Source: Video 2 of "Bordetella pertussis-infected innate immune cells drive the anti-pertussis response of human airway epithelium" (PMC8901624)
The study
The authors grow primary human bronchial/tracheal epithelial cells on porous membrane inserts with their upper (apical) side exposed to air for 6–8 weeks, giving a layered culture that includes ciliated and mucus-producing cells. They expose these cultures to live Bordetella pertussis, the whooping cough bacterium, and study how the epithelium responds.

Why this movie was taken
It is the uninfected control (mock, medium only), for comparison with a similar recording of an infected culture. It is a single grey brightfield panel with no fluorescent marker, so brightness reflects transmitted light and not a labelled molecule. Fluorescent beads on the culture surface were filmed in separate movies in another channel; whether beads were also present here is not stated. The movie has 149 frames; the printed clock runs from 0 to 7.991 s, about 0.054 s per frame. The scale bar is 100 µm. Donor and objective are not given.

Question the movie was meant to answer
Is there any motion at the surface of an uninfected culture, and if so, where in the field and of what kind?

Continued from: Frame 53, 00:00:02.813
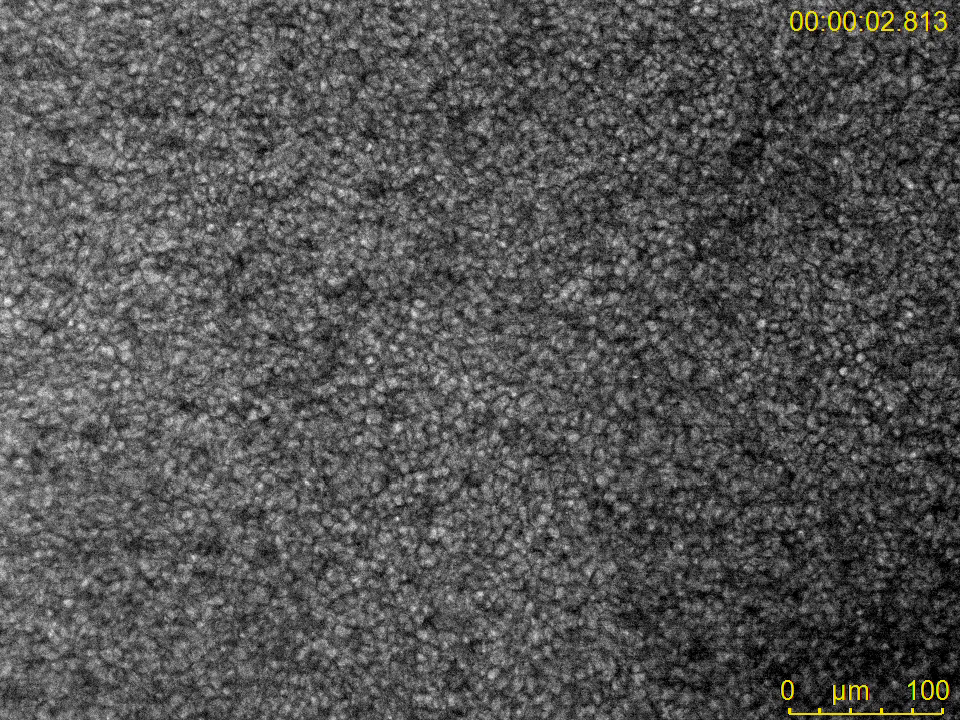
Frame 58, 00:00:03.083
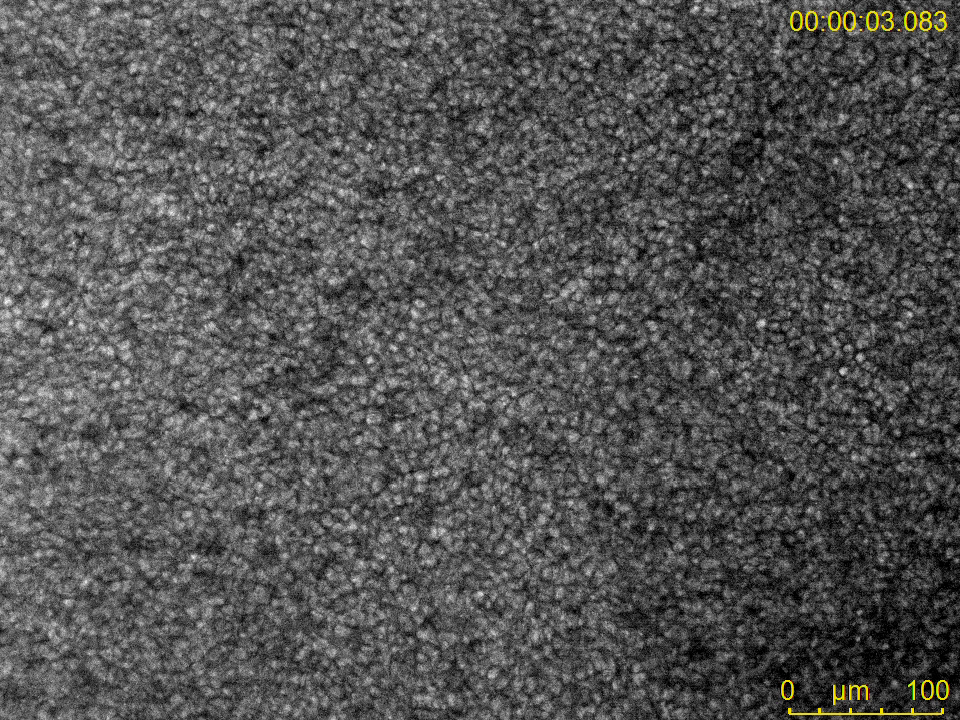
The ciliary stream carries all three bodies of the group past the broad rounded profile. Around 2.92 s the third body is just leaving the profile's far side, and the leading pair stands about 30 µm ahead of it. Their contrast against the cells below changes as they go, so first one and then the other catches the eye. Between 2.81 and 3.08 s both move about 23 µm, so there are two separate bodies and no jump from one place to the other.

Read this way, no speed is anomalous: each body keeps to 84 µm/s, well within the range known for mucus in bronchial cultures, where up to about 200 µm/s is reported (PMC5799192). No switching of activity between groups of ciliated cells is needed.

The cells between the bodies stay fixed. The other bodies nearer mid-field and the slower train in the dimmer half are still advancing in parallel.

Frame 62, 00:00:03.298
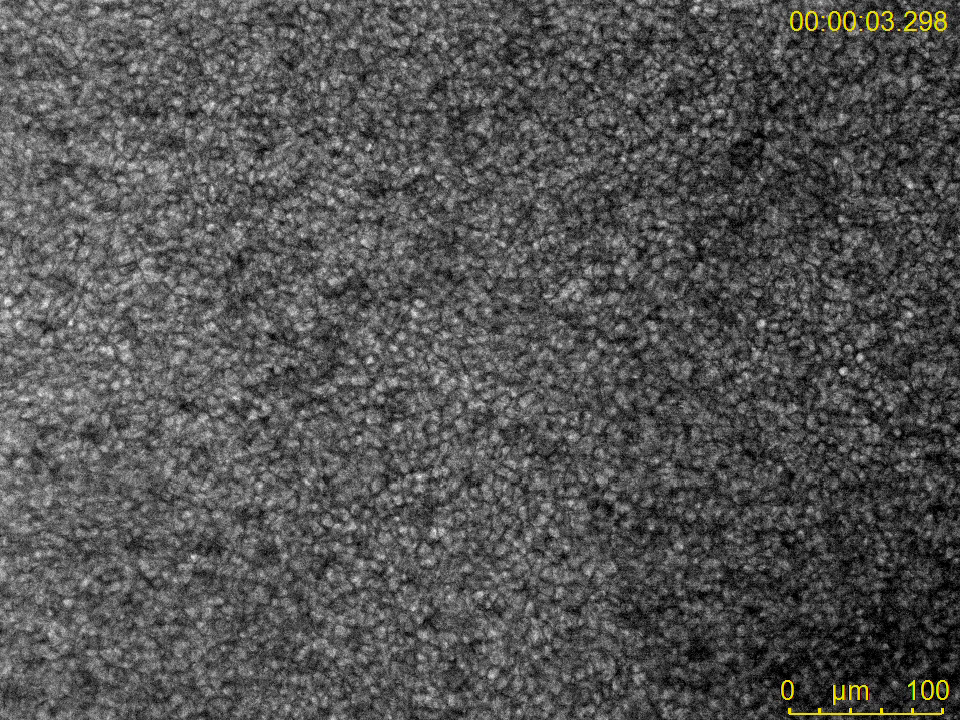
The stream carries the leading pair another 18 µm in 0.22 s, and the epithelium below stays anchored. By 3.298 s the pair lies over a bright stretch of cells and is hard to pick out by eye, but it is still on its line and its contrast with the background beneath it has not dropped. Nothing has relaxed or flared; the load is only camouflaged by the mosaic.

A body travelling nearer mid-field, in view since time zero, is now at the downstream edge and about to leave after crossing some 270 µm. Its speed was 82 µm/s throughout, with departures of only a few micrometres. That is a directed path over a distance of about thirty cells, which no local rearrangement of mucus could imitate.

The bodies behind it keep coming, so material leaving the field is followed by more from upstream. Dark gaps and cell profiles hold their places underneath.

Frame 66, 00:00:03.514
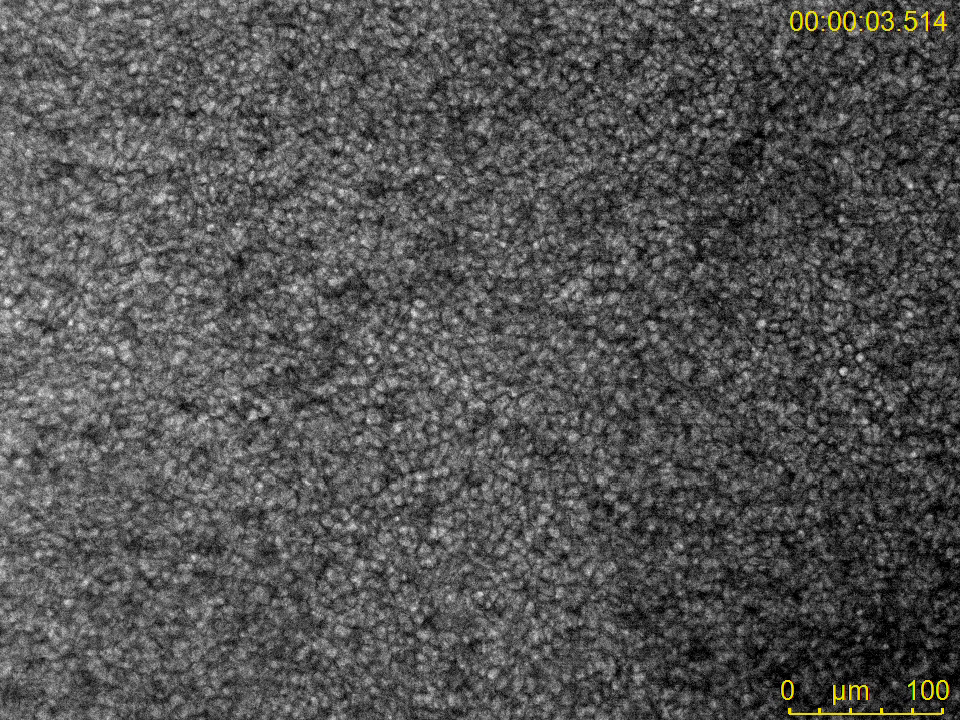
The epithelium keeps conveying material while its cells stay put; there is no pause. The leading pair moves about 18 µm in these 0.22 s and accounts for the diffuse brightening, roughly 25–30 µm wide, seen among the cells around 3.35–3.46 s. By 3.514 s the third body is easily seen again about 30 µm behind it.

The stationary profiles keep the same sharpness to within a fraction of a percent through this interval, so no shared blur complicates the reading. What varies is how well a pale, soft-edged body stands out from the cells beneath it.

The single body first in view near mid-field has now left at the downstream edge. Two others on neighbouring lines are halfway along or less, and the dimmer half still carries its slower train. The current is therefore continuous in time as well as broad.

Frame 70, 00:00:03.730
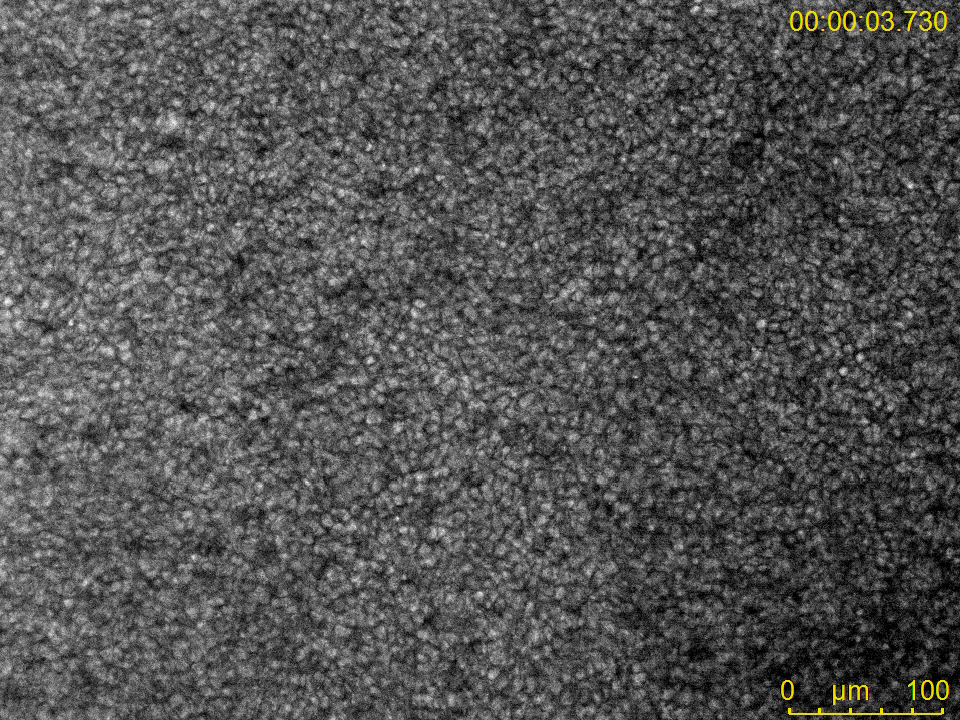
The ciliary stream brings the leading pair over a darker stretch of cells, where it stands out again. It has moved about 18 µm since 3.514 s at its usual speed. The bright streak about 30 µm long is the pair seen side-on to its travel: two bodies 18 µm apart, each 10–15 µm wide, lying across the direction of flow. One of the two is brighter, so at 3.730 s it can pass for a single compact spot.

The darker area beside it lies between the pair and the third body behind. It travels with them, so it is part of their optical outline, probably light bent out of a rounded, refractile body slightly off focus. That suits shed cells or beads at least as well as a fold of mucus.

Cell profiles nearby stay sharp and fixed. The group has now crossed over 300 µm with its arrangement intact, which points to objects held in one coherent moving layer.

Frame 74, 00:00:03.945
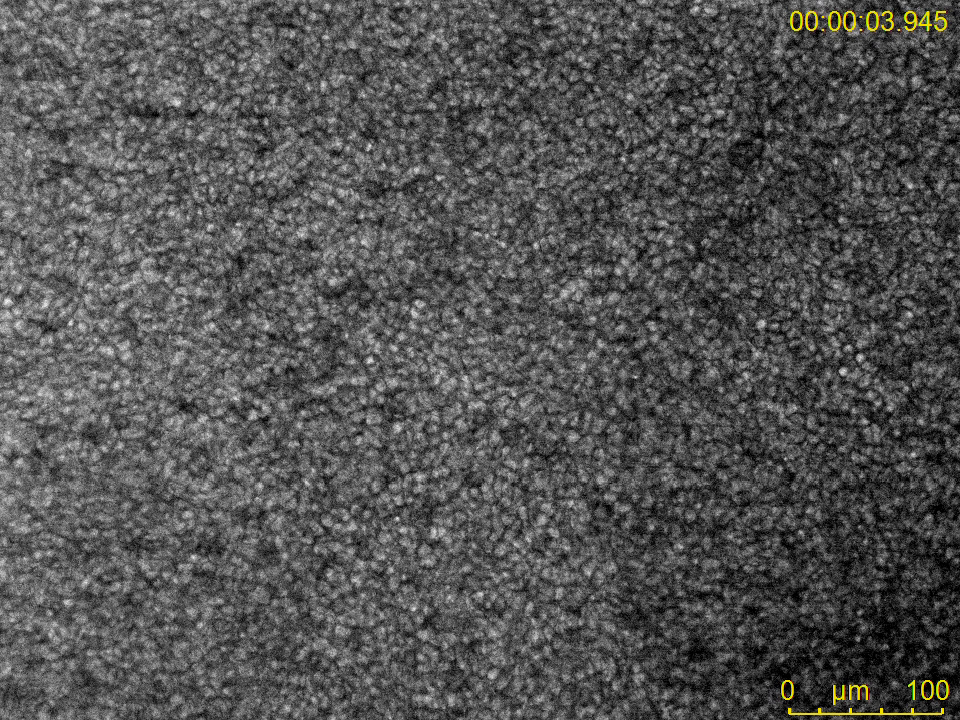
The stream moves the group another 18 µm toward the downstream edge of the field, with no reshaping. The pair, the dark interval behind it and the third body advance together, and their spacing is still about 30 µm. Where one part seems to lag or hold for a frame or two, the fixed bright and dark cells beneath are changing which edge of the bodies is visible. Fixed dark streaks in the mosaic add to that impression as the bodies slide past them.

Over the two seconds now ending, the small one-cell spots in the middle of the field have kept up their rhythmic in-place flicker at an apparent 7–9 Hz, at least as strongly as before. Ciliated cells thus seem to be beating steadily while the material above moves steadily, which is how continuous transport should be powered.

The two other bodies in the better-lit half and the train in the dimmer half continue along their own parallel paths.

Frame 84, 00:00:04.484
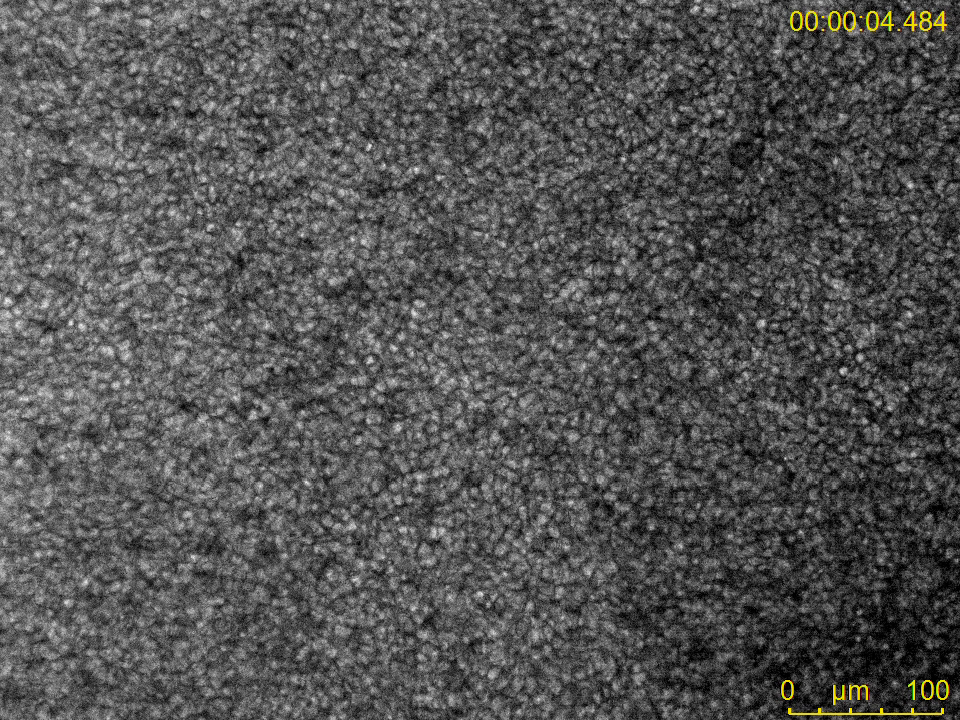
The ciliary stream carries the leading pair to the downstream edge of the field, about 46 µm further in 0.54 s, and it is about to leave. The third body still follows 30 µm behind. They fade from attention because they are reaching the border, not because mucus has relaxed or left focus.

Transport goes on elsewhere at the same time. Two bodies nearer mid-field, one single and one paired, each advance about 40 µm along nearly the same line, at 79–80 µm/s. In the dimmer half the diffuse patches and their filament move on at about 60 µm/s. The epithelium below keeps its gaps and cell profiles in place.

The group took about four and a half seconds to cross some 390 µm, at one speed. Such a path shows a sustained, directed current over this part of the culture, and the parallel paths show that it spans the field.

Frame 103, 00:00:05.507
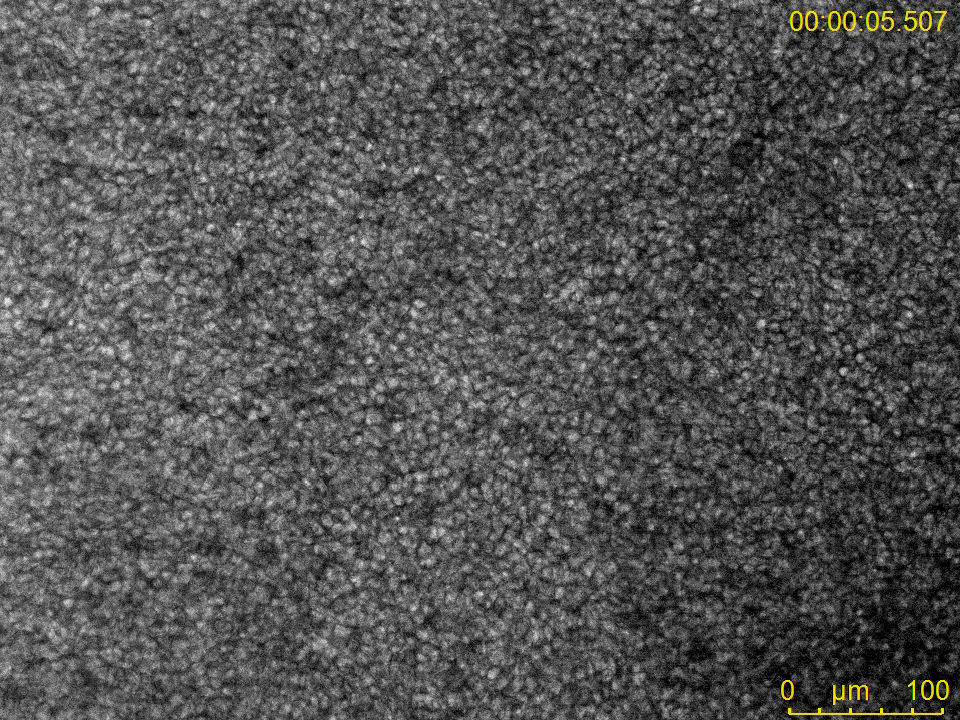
The current does not slacken in this second; the epithelium loses one set of bodies downstream and gains another upstream. The leading pair exits at about 4.6 s and its follower at about 5.0 s. At about 4.9 s a new single body enters on nearly the line of the two nearer mid-field, which meanwhile each move about 80 µm. Arrivals along the same line, each at 79–80 µm/s, suggest that the underlying cilia hold a stable direction.

In the dimmer half the slower, diffuse train also continues. At the far edge of that half, away from the better-lit side, the cells begin to look slightly darker, first toward the upstream end. The cells themselves stay in register, so something above them may be changing how light passes, perhaps thicker mucus arriving, though a slow change of focus or light could do the same.

The dark gap and the bright rounded profiles hold their positions, so the layer is neither drifting nor contracting.

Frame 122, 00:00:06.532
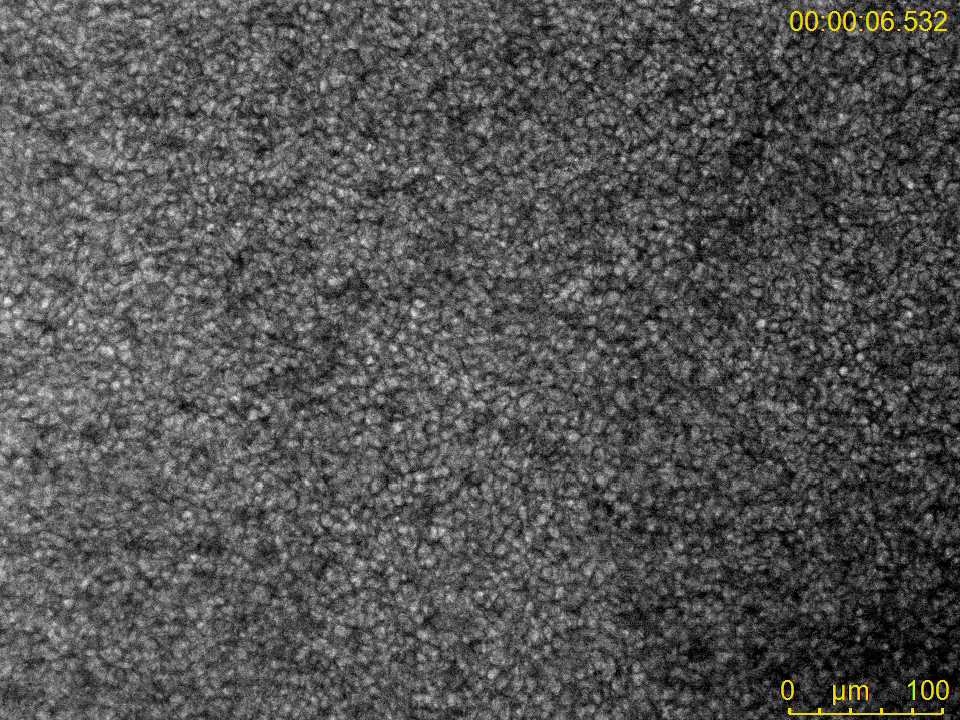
The ciliated surface keeps clearing material for another second over an anchored layer. The single body nearer mid-field leaves downstream at about 5.8 s after crossing the whole field, some 450 µm. The paired body behind it and the newest arrival each advance about 80 µm. In the dimmer half the diffuse train moves on more slowly, and fresh faint material enters at about 6.4 s, travelling the same way.

The in-place rhythm in the middle of the field persists as well: single-cell spots flicker at an apparent 7–9 Hz as strongly as in the first seconds. Nothing suggests that cilia have slowed or stopped, and the steady speed of the bodies above argues directly against it.

The darkening at the far edge of the dimmer half deepens, while the rounded dark gap and the cell profiles elsewhere hold their places to within a fraction of a micrometre. I would guess that a thicker part of the mucus is passing there.

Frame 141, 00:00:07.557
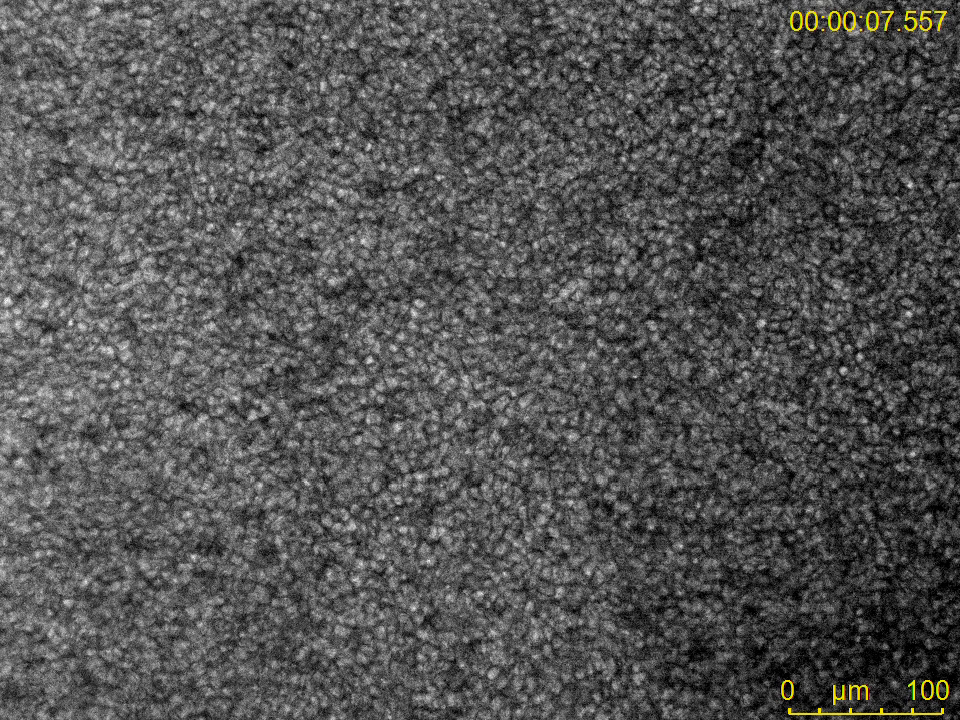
The surface stream continues without a lull. The paired body leaves downstream at about 7.1 s, having crossed some 450 µm, and the newest single body advances about 80 µm in this second, still at 80 µm/s. Fewer bodies are now in view on the better-lit side, so the stream is less obvious, but the one that remains moves as fast as those at the start. The drop is in the number of visible loads, not in transport.

In the dimmer half, the last of the diffuse train nears or leaves the downstream edge, and the faint material that came in a second ago follows at about 70 µm/s. The strip at the far edge has become a few percent darker than at first, and the pattern of light over its cells has altered more than anywhere else. Bending of light by uneven mucus above could do this, as could a slight change of focus there.

The rounded dark gap and the small bright profiles keep their places.

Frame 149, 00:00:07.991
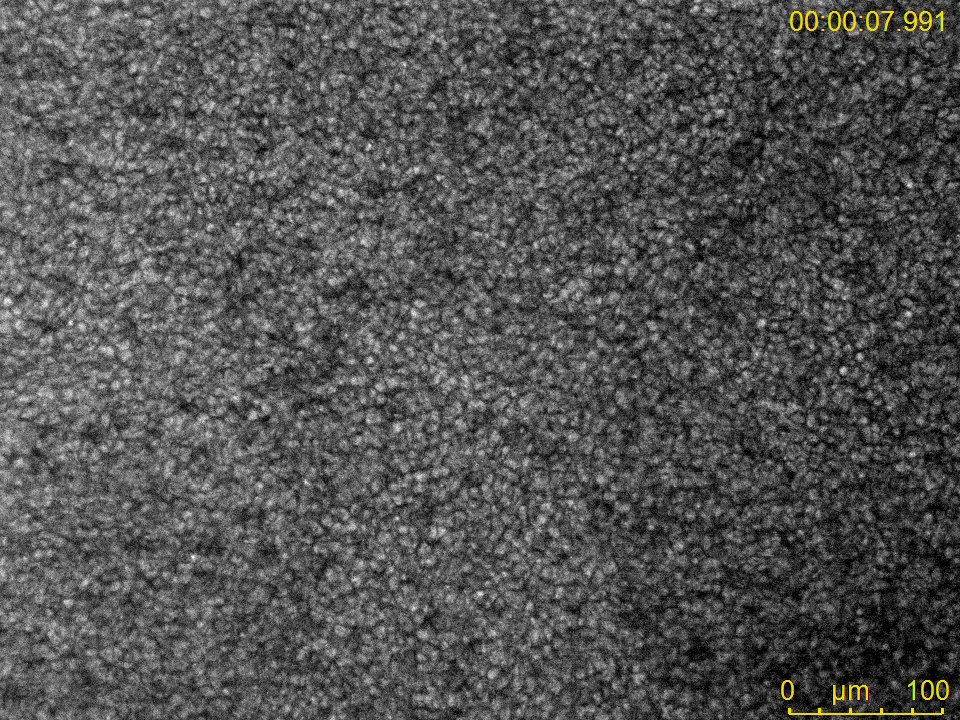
The epithelium ends the recording anchored and still transporting. The last single body in the better-lit half moves about 34 µm in these 0.43 s, close to 80 µm/s, and faint material in the dimmer half keeps moving in the same direction. The rounded dark gap, the pair of bright profiles and the faint curved band hold their places beneath.

Over eight seconds, then, this uninfected layer combines two motions. Above the cells, every body that can be followed moves one way at a steady speed, about 85–90 µm/s on the better-lit side, falling smoothly to about 60 µm/s on the dimmer side. At the cell surface, scattered spots one or two cells wide flicker rhythmically in place from beginning to end, most clearly mid-field at an apparent 7–9 Hz. Ciliary beating driving a mucus stream explains both, although no cilium is resolved and the rate may be folded down from a higher one.

This gives a clear baseline: a healthy culture of this kind should show steady directed clearance, so an infected culture without it would be abnormal.

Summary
The airway epithelium clears itself when multiciliated cells beat in a watery layer and push overlying mucus along, while the cells stay anchored. Here the layer was confluent, and its cell profiles and dark gaps kept their places from 0 to 7.991 s, to within about half a micrometre.

Above the cells, material was carried across the field throughout. A group of three rounded bodies crossed about 390 µm and left at 4.6–5.0 s. Other bodies followed parallel paths, some crossing the whole field (about 450 µm), and new ones entered at about 1.3, 4.9 and 6.4 s. Each well-defined body kept a steady speed, without pauses or returns. A more diffuse, filament-linked train moved the same way in the dimmer half. The bodies could be shed cells, mucus clumps or beads.

At the cell surface, small spots about 10 µm across flickered rhythmically in place during all parts of the movie, which fits tufts of beating cilia.

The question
Yes, there is motion, and it is of two kinds. The first is directed transport across nearly the whole field, in one direction, roughly parallel to the border between the better-lit and dimmer halves. Its speed falls smoothly from about 85–90 µm/s on the better-lit side to about 60 µm/s on the dimmer side. This is within the range reported for bronchial cultures, where up to about 200 µm/s is seen (PMC5799192).

The second is in-place rhythmic flicker, strongest mid-field at an apparent 7–9 Hz, with patches nearer 6–7 Hz toward the dimmer edge and in parts of the better-lit half. Beating cilia are the likely source, but no cilium is resolved. At about 18.5 frames per second, 8 Hz could also be 10.5 Hz, and 6.5 Hz could be 12 Hz, so a true beat frequency cannot be given.

The same measurements on the companion brightfield movie of an infected culture found no comparable stream or rhythmic patches. In the bead movies, beads moved at about 127 µm/s in the mock culture and stayed almost still in the infected one. These are single recordings of each kind.

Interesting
Transport speed changes gradually across the field. It could be part of a broad swirl, as in other bronchial cultures (PMC5799192), or shear within uneven mucus. I am sure of the gradient and unsure of the cause, since the paths are nearly straight here. Tracking beads over the whole insert would show whether speed rises with distance from a centre.

The beating spots are scattered, one or two cells wide, and differ in apparent rate from place to place, yet the stream above is smooth. In other cultures sparse ciliated cells suffice to drive mucus (PMC5799192). My confidence is moderate. Filming above 100 frames per second, then staining the same field for acetylated tubulin and MUC5AC, would give true rates and cell identities.

From about 4–5 s a strip at the far edge of the dimmer half darkens by a few percent, beginning upstream. Thicker mucus arriving is my guess, and a local change of focus is possible. Optical sections through the mucus during filming would decide.

